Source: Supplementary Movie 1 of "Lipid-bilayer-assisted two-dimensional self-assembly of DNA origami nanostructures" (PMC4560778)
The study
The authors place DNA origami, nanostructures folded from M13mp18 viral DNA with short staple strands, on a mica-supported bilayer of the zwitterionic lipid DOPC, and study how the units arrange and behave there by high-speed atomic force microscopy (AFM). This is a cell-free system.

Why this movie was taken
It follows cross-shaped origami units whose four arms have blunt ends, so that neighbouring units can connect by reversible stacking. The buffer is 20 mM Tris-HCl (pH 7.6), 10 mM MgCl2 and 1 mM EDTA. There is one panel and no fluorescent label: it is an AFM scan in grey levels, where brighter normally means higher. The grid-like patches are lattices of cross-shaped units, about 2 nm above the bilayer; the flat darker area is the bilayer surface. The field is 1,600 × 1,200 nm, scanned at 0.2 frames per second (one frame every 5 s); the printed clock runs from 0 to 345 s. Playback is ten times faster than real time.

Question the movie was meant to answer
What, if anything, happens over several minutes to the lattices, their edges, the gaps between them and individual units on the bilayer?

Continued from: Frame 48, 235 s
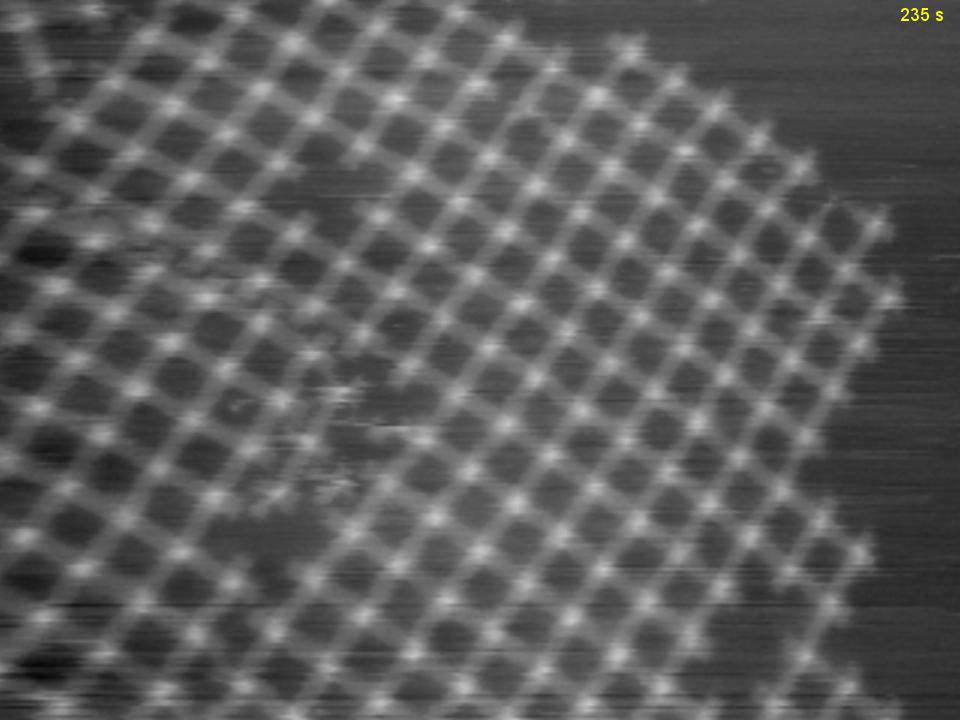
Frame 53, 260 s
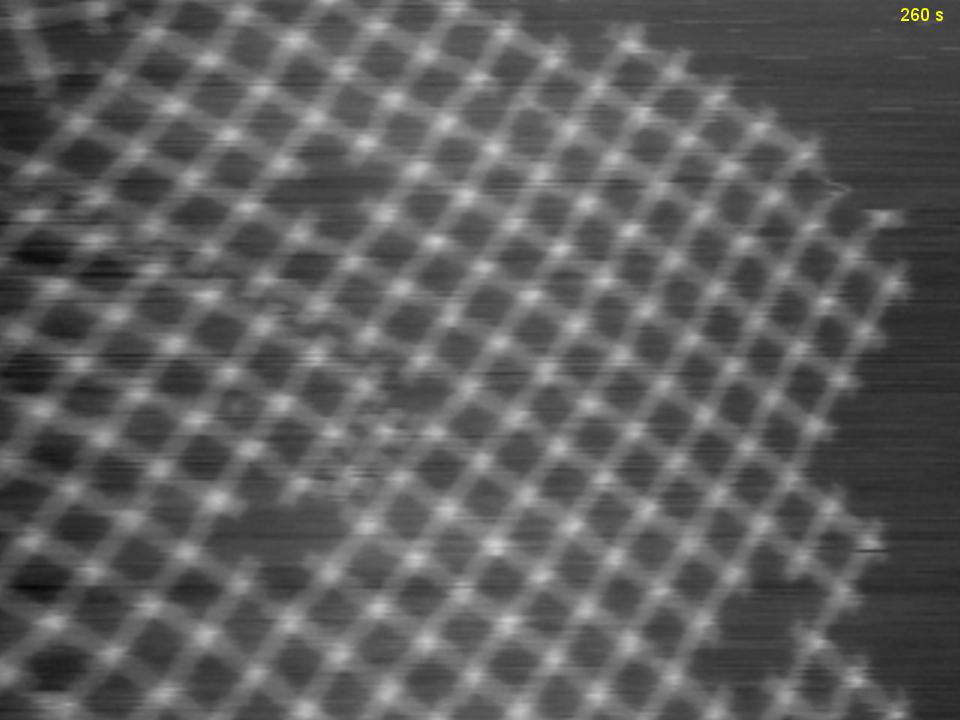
The upper part of the seam is filling gradually, while the crystal on either side holds its registry. The central seam pocket, still open at 235 s, contains units by 240 s. From 245 s several bright centres persist there, extending the lower-left domain's rows and narrowing the gap. By 260 s a unit bridges part of it, but arms and centres beside it remain jumbled and streaked. Units are probably being trapped between two nearly matched edges, where a small offset stops all four arms from stacking at once. Rearrangement of units already at the seam could contribute too. The larger opening below, created by 225 s, stays empty.

Between 255 and 260 s both crystals turn together by about 1° with no new break between them. The imperfect seam may already be strong enough for the two domains to move as one body.

The captured cluster stays aligned and attached throughout, so its docking has outlasted the earlier brief contacts, although an open recess beside it remains unfilled. Exposed corner units are less secure: the one beyond the loose-arm site streaks at 250 s and is only partly traced at 260 s, consistent with moving on few contacts or being nudged by the tip. The interior hole remains open.

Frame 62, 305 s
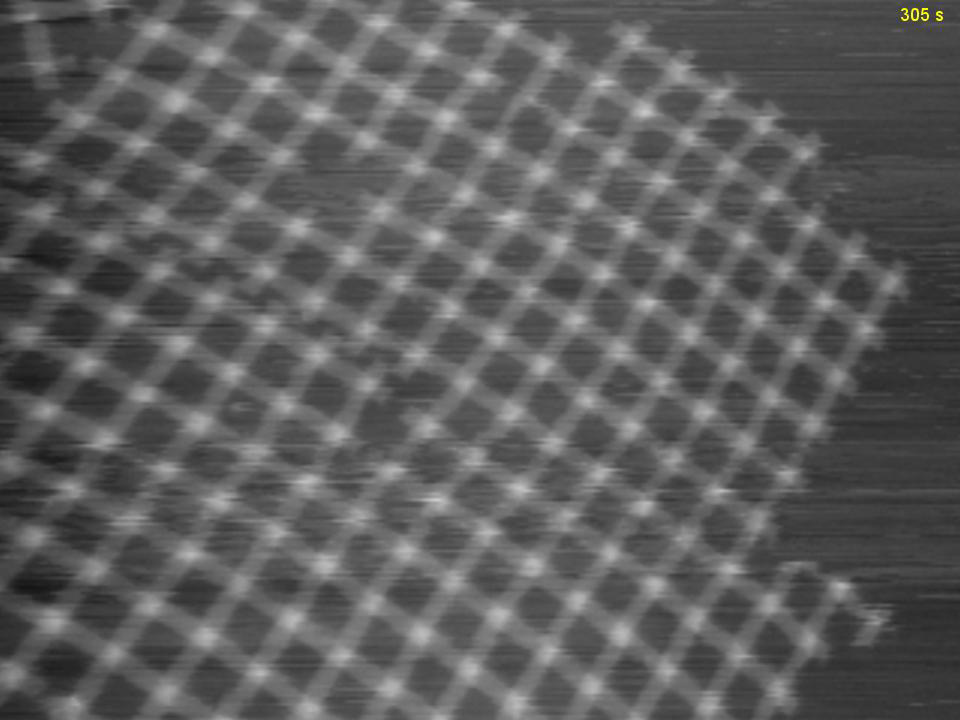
The two crystals are now joining across the seam. The large opening in its lower part, still bare at 265 s, is filled by 270 s, and rows then run through it almost without a break. Neither crystal shifts measurably in that scan, so units must have entered or moved in from the seam rather than the gap being squeezed shut. Near-parallel edges would let them stack on both sides. Higher up, jumbled units persist until about 300 s. By 305 s part of that jumble has given way to a small, cleaner opening, probably because a poorly stacked unit left or fitted in nearby.

At the outer edge, the reassembled corner and captured cluster hold until 290 s. At 295 s the corner breaks up in mid-scan and the cluster is gone, and by 300 s the recess beside it is filled in register. Probably part of the projection let go and slid inward to a site with more contacts; fresh units could also have filled it. A unit still streaks at the new tip.

The exposed unit and loose arm at the upper-right step are also lost, while the interior hole stays open.

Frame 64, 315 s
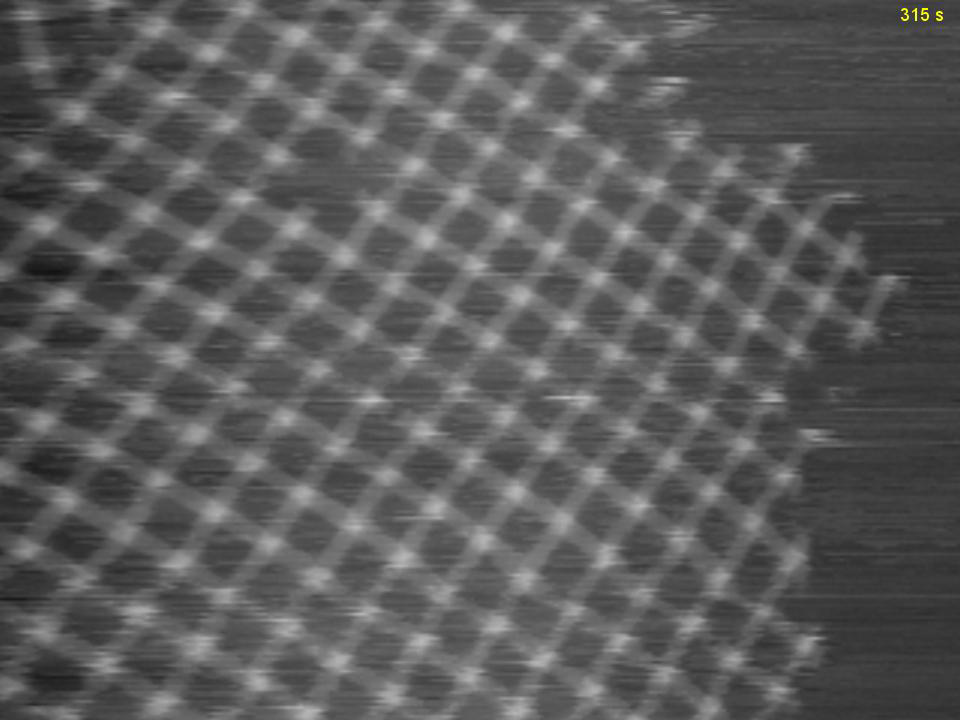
The two crystals have now fused into one nearly continuous lattice. At 310 s jumbled units and a small opening still interrupt the seam, but by 315 s regular crosses occupy almost all of it and rows run through both former domains. In the same scan the lower-left domain slides about 15 nm, a fraction of a unit, relative to the main lattice. Because the two sides move by different amounts, whole-frame drift cannot explain it. The slide probably brought its arms into register, so that loosely held units could stack on all sides.

The site near the upper edge that had held only a thin, curved arm also gains a normal bright-centred cross. Either a misfitting unit finally stacked properly, or an intact one replaced it; in lattices on mica, intact origami can displace damaged ones in this way (PMC9853508).

The free edge meanwhile erodes. The streaked unit at the lower tip leaves by 310 s, and by 315 s several units have gone from the upper facet, leaving a notch with a mobile piece, and at least one from the right edge. Fewer contacts make these units easier to lose, possibly with tip assistance. The interior hole remains open.

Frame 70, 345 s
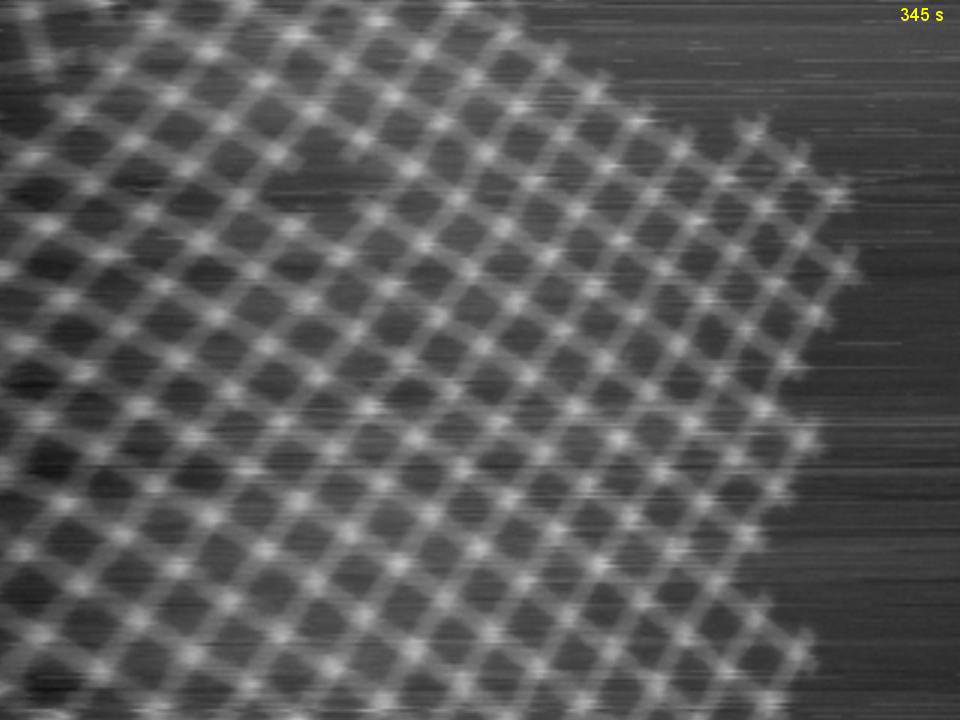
The fused lattice is repairing its outline as a single crystal, then settling. Around 320 s two loosely held units sit at the right edge beside a recess opened by the recent losses. By 325 s that recess is mostly filled, and by 330 s completely. Rows now run straight from one former domain into the other, with no seam left to mark where they met. Small slides along the edge, re-docking units or fresh arrivals could all have filled the recess.

The upper notch is already filled by 320 s, leaving a straight facet, and by 330 s a row of about three units docks in register on it beside the corner. It stays to 345 s, perhaps captured as one piece because units stacked on each other and on the facet resist leaving. The lower right corner is still disturbed at 330 s and regular by 335 s.

From 335 s the outline barely changes, consistent with fewer poorly bonded units, though exchange of identical units would go unseen. The interior hole remains open, and a misfitting unit at the upper-left corner of the lattice still leaves a gap, so ordering is extensive but incomplete.

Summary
Cross-shaped DNA units, loosely held on a DOPC bilayer, form a two-dimensional crystal through weak, reversible stacking between blunt arm ends. At 0 s two lattices, misoriented by about 7 to 9°, met along a defective seam. Edge units came and went within single 5 s scans, and sites offering more contacts tended to fill. Between 55 and 65 s the left-hand domain slid about half a unit and turned to within about 2 to 3° of the main lattice, except in its lower part, which lined up more slowly. By 70 s a corner of about eight to ten units had gone and a similar-sized rotated cluster lay outside, probably the same piece. About three or four units rebuilt part of that corner by 170 s. The cluster docked, released and redocked between 185 and 215 s, then swung into register by 225 s and held until 290 s. One interior unit lost by 20 s was replaced by 45 s; another left between 100 and 110 s, and its hole never closed. The seam opened, shifted and gradually filled. A final slide of about 15 nm between 310 and 315 s left one nearly continuous lattice, whose outline changed little from 335 s. Probably, repeated breaking and re-forming of contacts let poor arrangements be replaced by better-bonded ones.

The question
The lattices are dynamic: edges gain and lose units, pieces detach and dock, vacancies open and sometimes fill, and two domains reorganise into one nearly continuous crystal. The movie answers this clearly at the level of lattice structure. Edge exchange shows at 5 to 20 s, vacancy filling at 40 to 45 s, domain reorientation at 55 to 65 s, piece detachment at 65 to 70 s, interior loss at 100 to 110 s, cluster docking at 185 to 225 s, and fusion at 240 to 315 s. It answers only partly for mechanism. Units are identical and often move faster than one scan, so for single units sliding, re-docking and fresh arrival cannot be separated; only the movement of whole domains could be followed. Without a low-force or intermittent-scan control, the tip's contribution stays unknown, and one field gives no reliable rates.

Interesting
First, interior holes differed. The one-unit hole beside the loose seam refilled within about 25 s, whereas the fully enclosed one stayed empty for about 235 s. In the paper's Supplementary Movie 2 an interior hole also stays open to 80 s and is filled by 85 s, in a scan in which the narrow strip of units beside it loses edge units. So filling may need a neighbour to let go briefly rather than simple lateral entry. Confidence is moderate, from three holes. In other origami lattices on bilayers, units also enter and leave at internal defects (PMC9853508). Labelled units added to the buffer, and deliberately made holes at different depths, would test it.

Second, the cluster turned into register while apparently held through one unit, and the whole left-hand domain did so against the main lattice, resembling oriented attachment in other crystals. I am fairly confident of both rotations, less so of the hinge or the cluster's identity. Faster scanning and marked units, with stacking blocked on chosen arms, would test it.

Third, thin or curved arms sat at persistent defects. One site near the upper edge held such an arm from about 10 to 310 s, beside a site that filled normally at 70 s, and gained a normal cross only at 315 s; another lasted at the upper-right step from 155 to about 295 s. Misfolded or damaged origami may poison lattice sites until an intact unit displaces them, as reported on mica (PMC9853508). Confidence is low, since mobility and tip contact distort shape. Purifying units, adding known malformed ones and varying tip force would separate these causes.

